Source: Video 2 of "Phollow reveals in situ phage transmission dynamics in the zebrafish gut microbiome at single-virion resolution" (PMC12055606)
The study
The authors build a live-imaging method for following phages in bacterial cultures and in the zebrafish gut. Their E. coli HS strain (a human gut commensal) carries a P2-like prophage, DuoHS, whose major capsid protein bears a SpyTag. The bacteria constitutively make SpyCatcher fused to a fluorescent protein, which binds the SpyTag covalently. These engineered bacteria are called virocells.

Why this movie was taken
It is part of the basic description of the tagged phage in bacterial culture, without an animal host. Virocells are held under TSB with low-melt agarose containing mitomycin C (8 µg/ml), a DNA-damaging drug used to induce the prophage. One greyscale panel shows the fluorescent SpyCatcher signal, whether free in the bacteria or bound to capsid protein; the fluorescent protein is not named for this movie (probably mNeonGreen). Structured illumination (Zeiss Elyra 7), four tiled fields merged, one frame every 10 min, clock 0 to 370 min. Scale bar 15 µm.

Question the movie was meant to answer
How do the bacteria and the distribution of the fluorescent signal change over time in mitomycin C, if at all, and do all cells behave alike?

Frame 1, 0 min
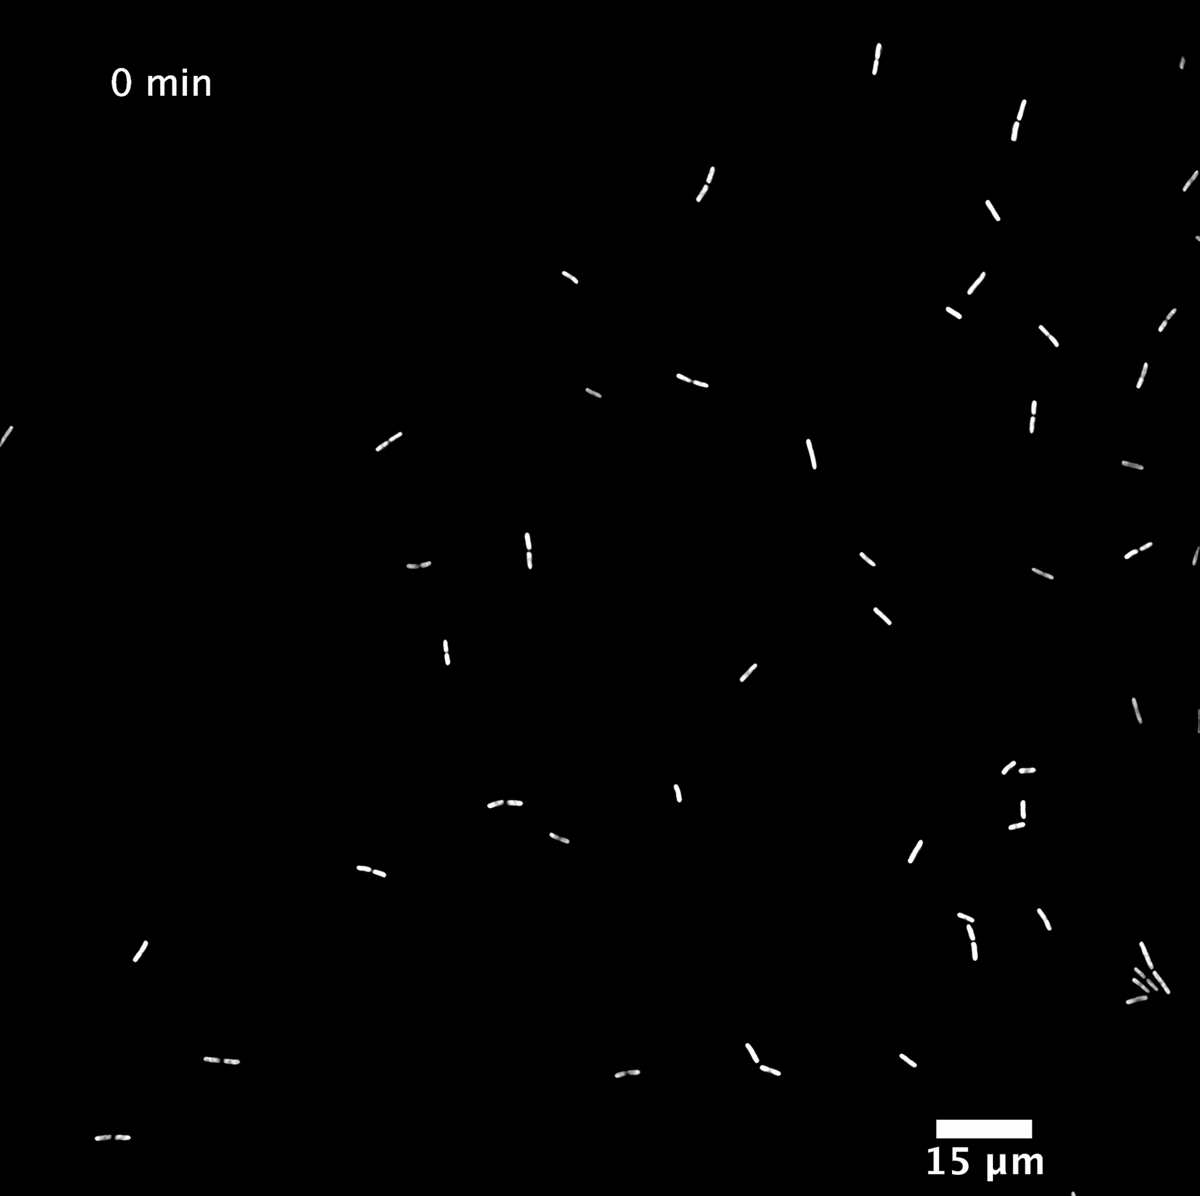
These E. coli HS virocells are lysogens: each carries the P2-like prophage DuoHS silent in its chromosome while constitutively making fluorescent SpyCatcher. Mitomycin C crosslinks DNA, and in E. coli generally the resulting damage activates RecA, triggers LexA cleavage and the SOS response, and blocks division through SulA, so damaged cells elongate into filaments. Many prophages are released from repression by the same response, directly or through an SOS-controlled antirepressor; which route DuoHS uses can't be told from here. If it is induced, SpyTagged capsid protein should capture SpyCatcher, gathering a diffuse cytoplasmic signal into foci where capsids assemble, before phage enzymes lyse the host and free the virions. The movie tests whether this happens, when, and in which cells.

At time zero the cells look like an ordinary growing population that has not yet responded. They are short rods of about 2–5 µm, and many lie end to end in pairs with a dark gap or constriction between them, so they were dividing or had just divided. SpyCatcher fills the cytoplasm without distinct foci, as expected if it is mostly unbound, although saturation in the brightest cells could hide small ones. Some cells are clearly dimmer, probably from differing SpyCatcher levels or focal position.

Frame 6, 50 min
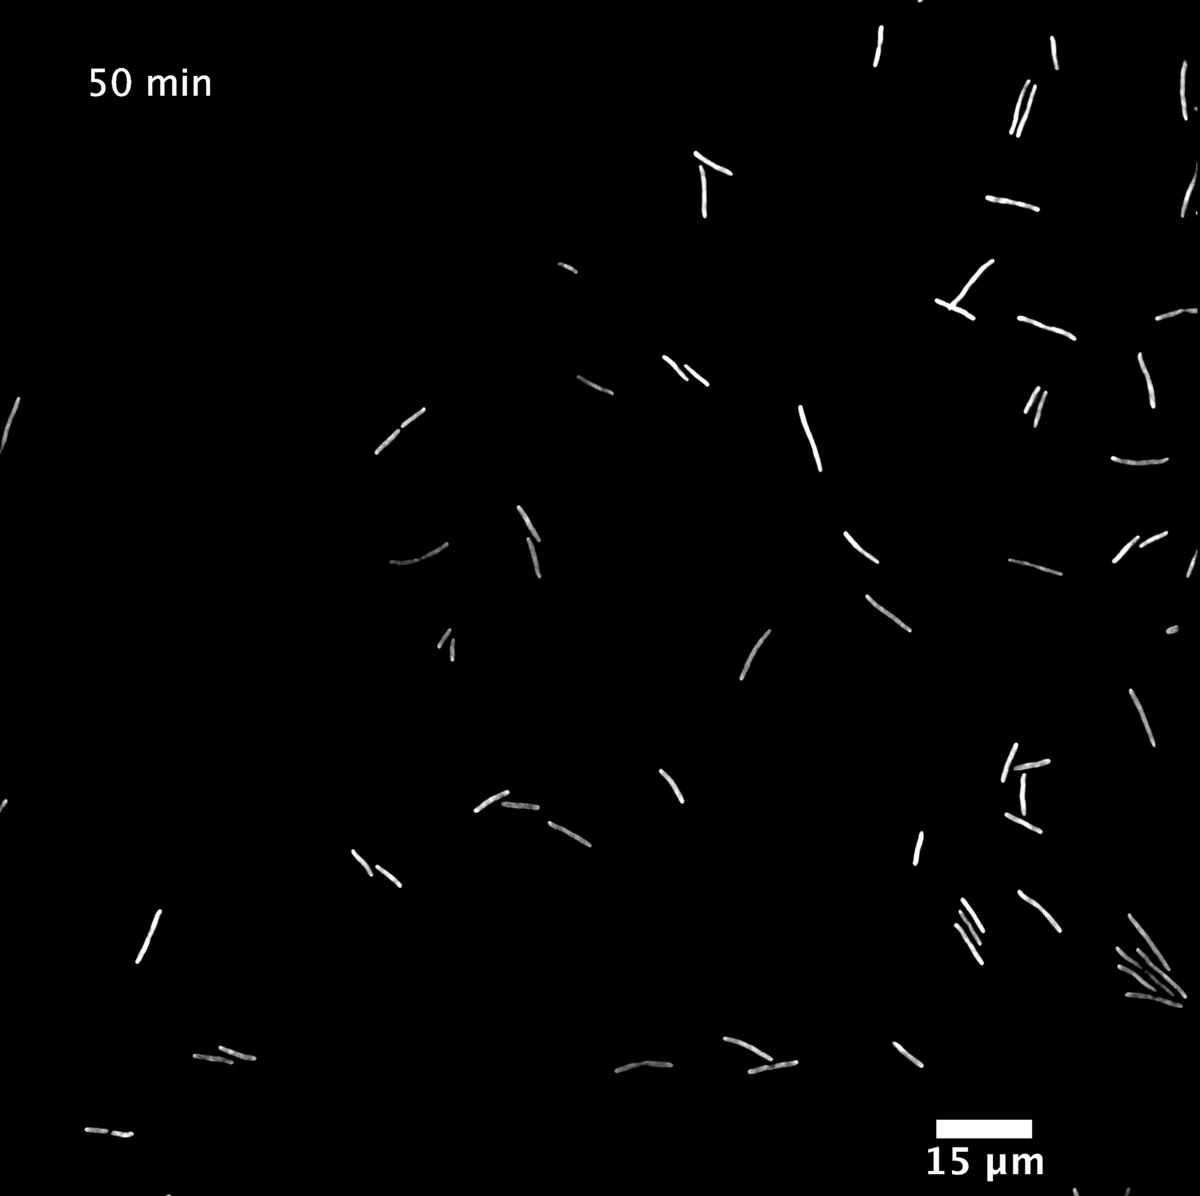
The virocells are now growing without dividing, the filamentation expected when DNA damage blocks septation through SOS, although this strain's SOS activity isn't measured here. Several single rods of about 3–4.5 µm have reached 8–10 µm, more than doubling in 50 minutes without visibly splitting, so biosynthesis and wall elongation continue while division is held back. Paired cells seem to have finished divisions that were already under way: sisters came apart, mostly within 20–30 minutes, and slid alongside each other as they lengthened under the agarose. I see no clear new rounds of division.

The response is uneven. A few cells have barely lengthened, including one isolated short rod that has also become dim, perhaps because of heavier damage or poorer starting physiology.

SpyCatcher still spreads along each cell, with mild unevenness but no distinct foci, and no cell clearly lyses. Capsid assembly is therefore not yet detectable, which doesn't exclude early prophage expression. Most cells dim over the first 40 minutes; at 50 minutes those in one part of the field brighten by about half while others hardly change, so this is probably a difference between tiles in focus or scaling rather than a burst of synthesis.

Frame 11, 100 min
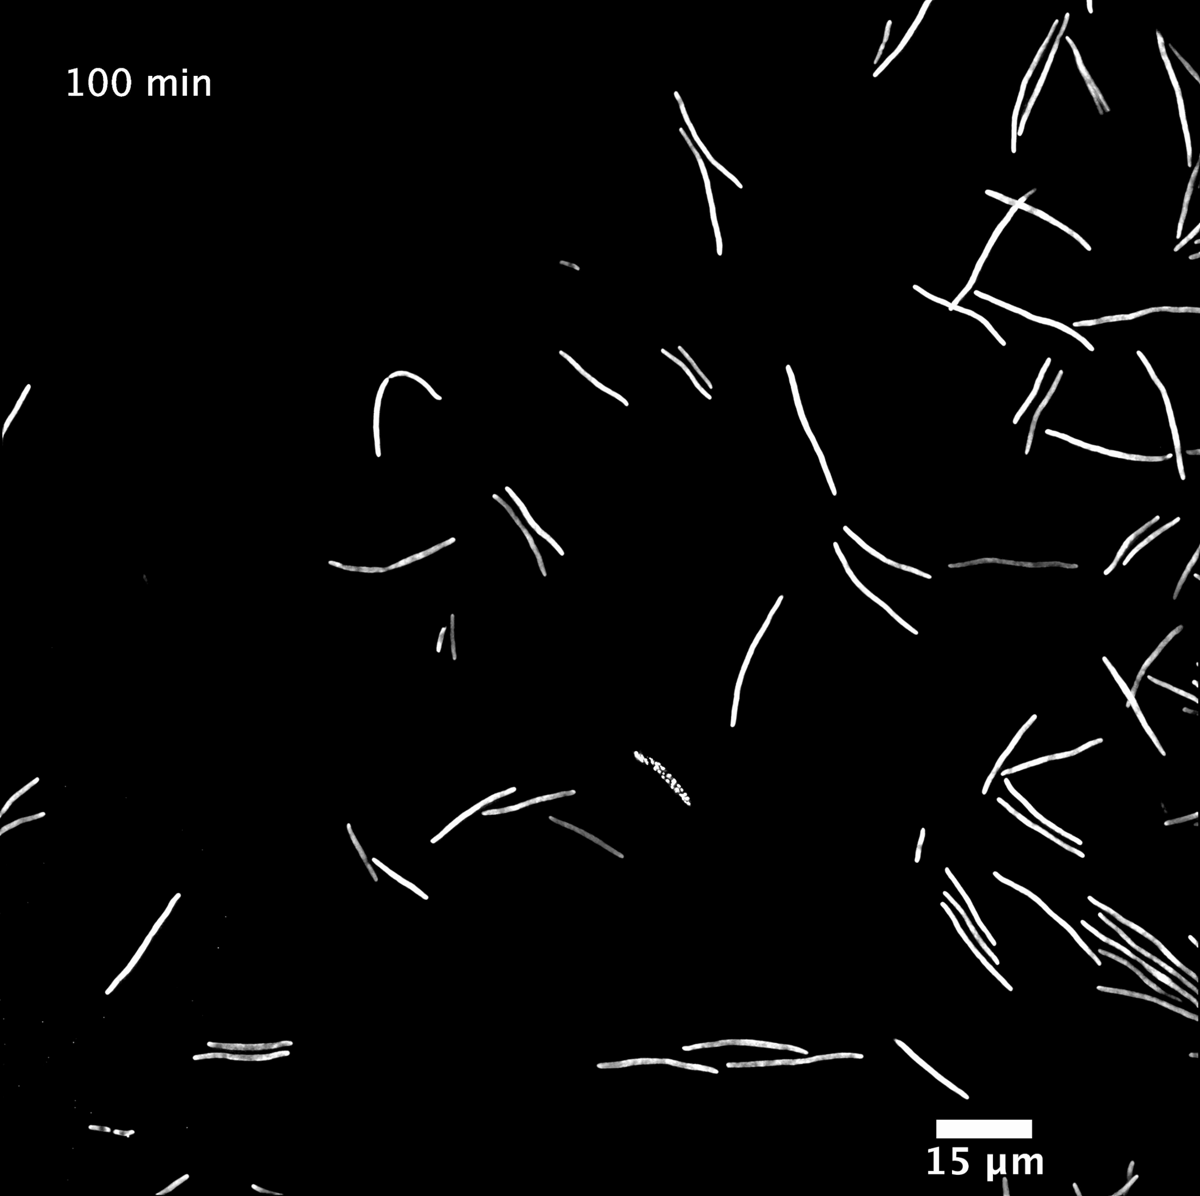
The lytic programme has become visible in one cell, while most virocells keep elongating without dividing. In that cell, near the middle of the field, SpyCatcher was still smooth along a rod of about 10 µm at 90 minutes. By 100 minutes it is a dense array of bright foci, as expected if SpyTagged capsid protein has captured it into assembling capsids or virions. The array is broader than the former rod, so the envelope has probably loosened or ruptured; the dark gaps could reflect capture, leakage of free SpyCatcher, or both. Ten-minute sampling can't separate assembly from lysis.

Filaments of 8–10 µm have roughly doubled to about 20 µm, so phage output has not yet halted their growth. A few cells remain outside this response: one rod stays near 5 µm, and a short, non-growing pair has become patchy, perhaps from damage.

Faint specks newly scattered toward one edge may be released virions, but their source isn't visible.

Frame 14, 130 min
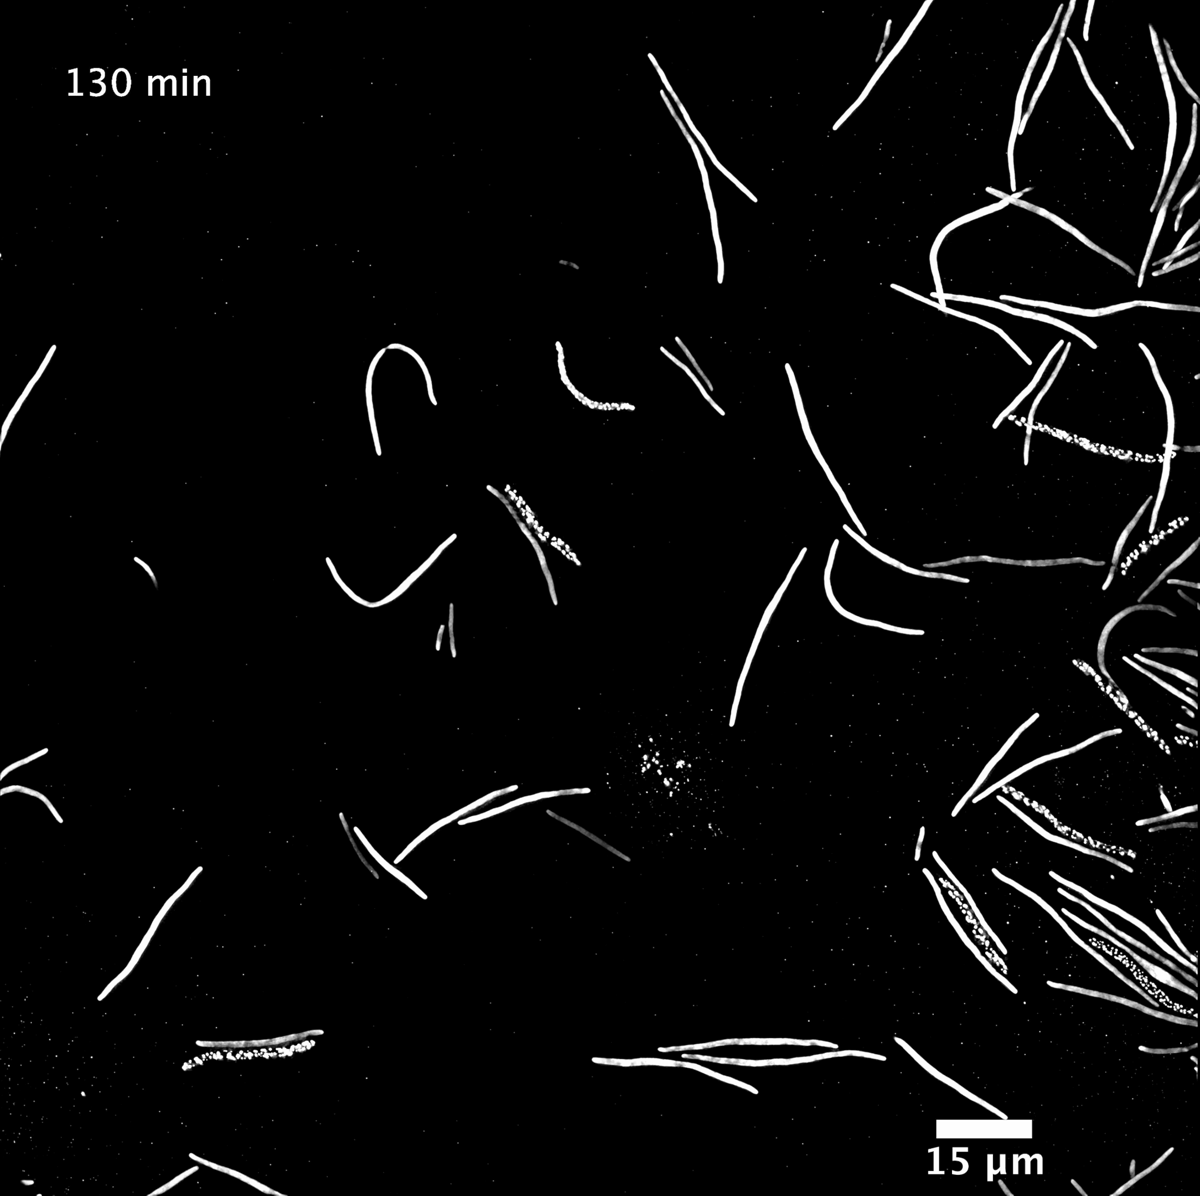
The lytic programme is now spreading through the virocells, and the first cell to enter it has released its phage. Its foci held together as a rod-shaped array through 120 minutes, then scattered into a cloud of specks by 130. The broadened array seen at 100 minutes was therefore not final release: the foci stayed confined for at least 20 minutes, probably by a weakened envelope or the agarose pocket.

About eight to ten more filaments have turned granular, each within one or two frames, as expected when SpyCatcher concentrates on SpyTagged capsids. One is granular toward one end and still smooth at the other, so it may be caught mid-conversion. Granular cells largely stop lengthening, whereas smooth filaments keep growing, one from about 21 to 29 µm. Timing appears cell-autonomous: in several side-by-side pairs, one cell converts while its neighbour stays smooth.

The short, non-growing pair dies differently. A bump on one cell at 100 minutes is replaced by 110 by a smooth, bright, round body about 1.6 µm across, while both rods lose most of their signal. It is probably cytoplasm bulging through a breached wall, with no granular array visible. Body and rods are gone by 130, so it probably burst. Fine specks now dot the background, consistent with drifting virions.

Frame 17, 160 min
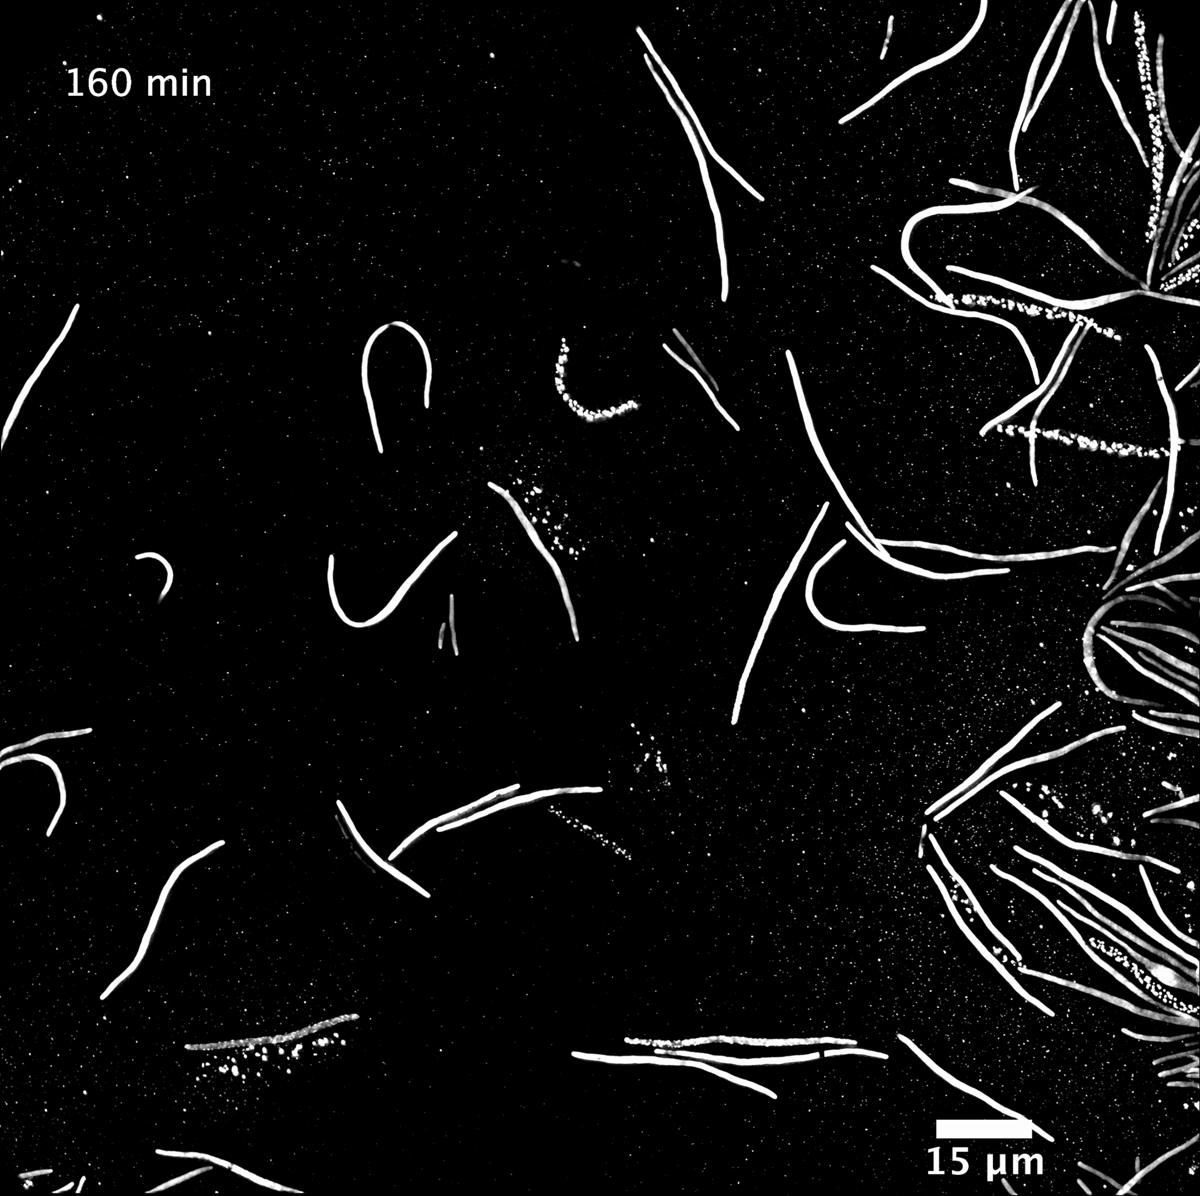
Conversion and release now overlap across the virocells, each cell keeping its own schedule. Several granular filaments have burst: the central one scattered into a cloud by 140 minutes while its smooth neighbour kept growing, and others in the dense group broke up between 140 and 160, leaving sparse clumps. Fine specks thicken most around that group, as expected for virions diffusing through the agarose, though changed display scaling may exaggerate the rise.

New filaments meanwhile switch from smooth to granular. Two are caught at 160 with fine puncta strung along a still filled outline, perhaps an early stage of capture, and the half-converted curved cell is now granular throughout. Release follows only after a delay: the arrays that have burst first held their shape for roughly 20–40 minutes, and others have stayed rod-shaped for at least 30, probably through differences in envelope breakdown or confinement.

Most filaments remain smooth, and some still lengthen, one from about 29 to 37 µm. Their persistence beside burst cells fits independent induction; lysogens generally also resist superinfection. Narrow dark gaps now interrupt a few, perhaps late septation.

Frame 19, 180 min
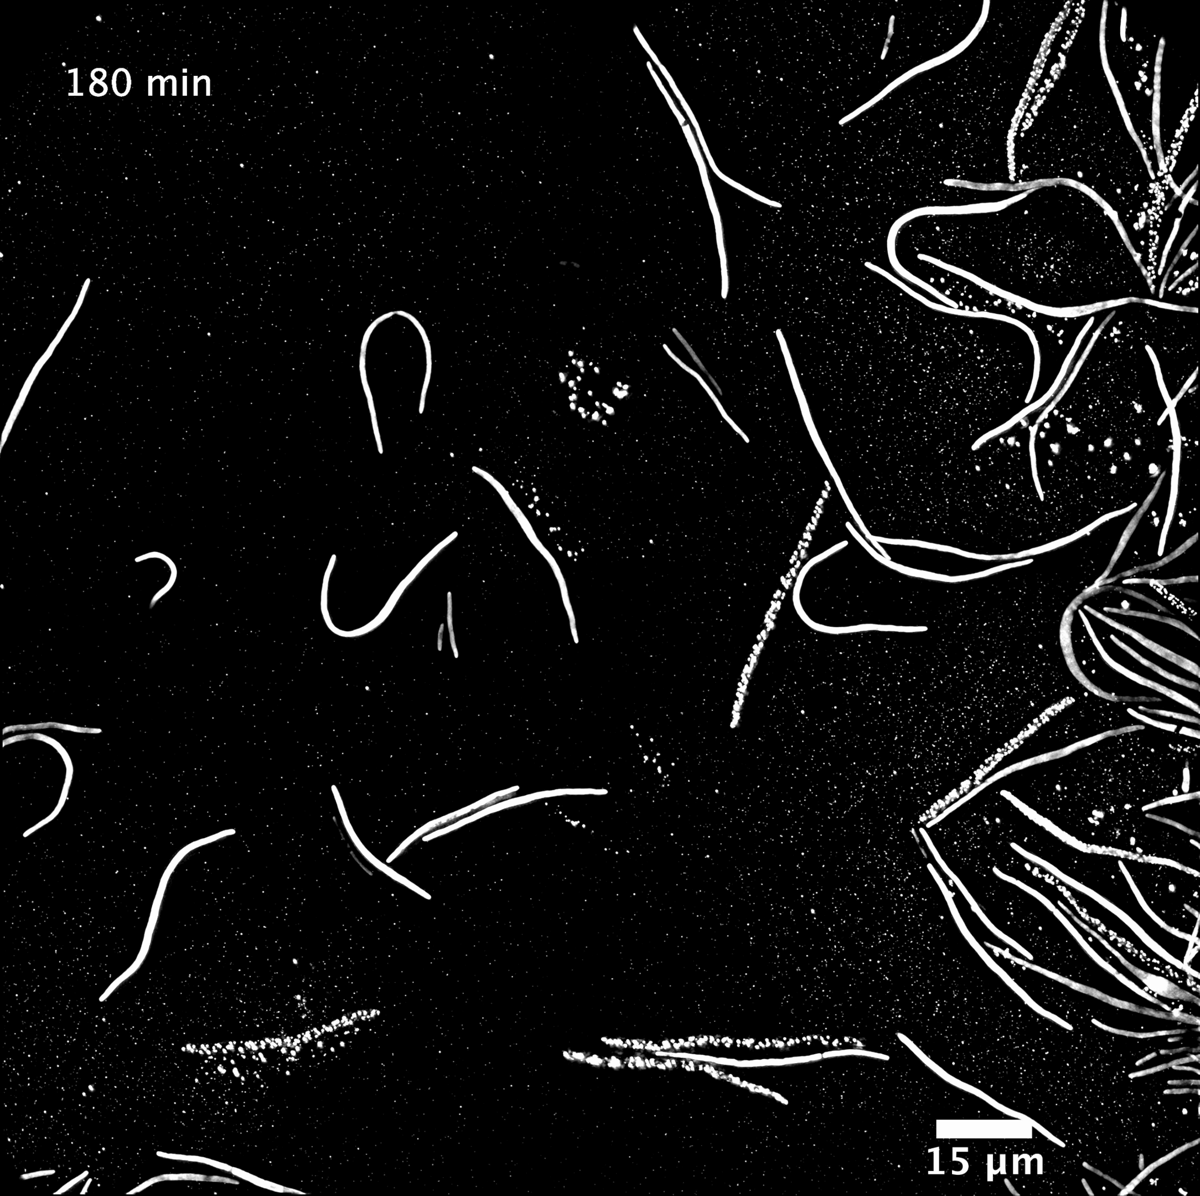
Conversion and lysis are still running cell by cell, and several more virocells pass from one stage to the next here. A straight filament of about 37 µm, smooth at 160 minutes, is granular from end to end by 170, so capsid protein probably captured SpyCatcher along its whole cytoplasm within one sampling interval. It still holds its rod shape at 180. The two filaments that were finely punctate at 160 are coarsely granular by 170, as if free SpyCatcher has drained into fewer, brighter foci. One member of an angled pair and a second filament in the lower bundle convert by 180, while smooth neighbours remain beside them.

Release leaves two kinds of product. Two granular filaments in the crowded region burst by 170, and fine specks spread between the neighbouring cells, as expected for freely diffusing virions. Coarse clumps stay near the old cell tracks, probably virions or capsids aggregated or trapped on envelope debris. The curved granular cell begins to break at one end by 170 and is scattered clumps by 180.

Many smooth filaments survive amid these specks and some still lengthen, which again favours independent induction over lysis spreading by contact.

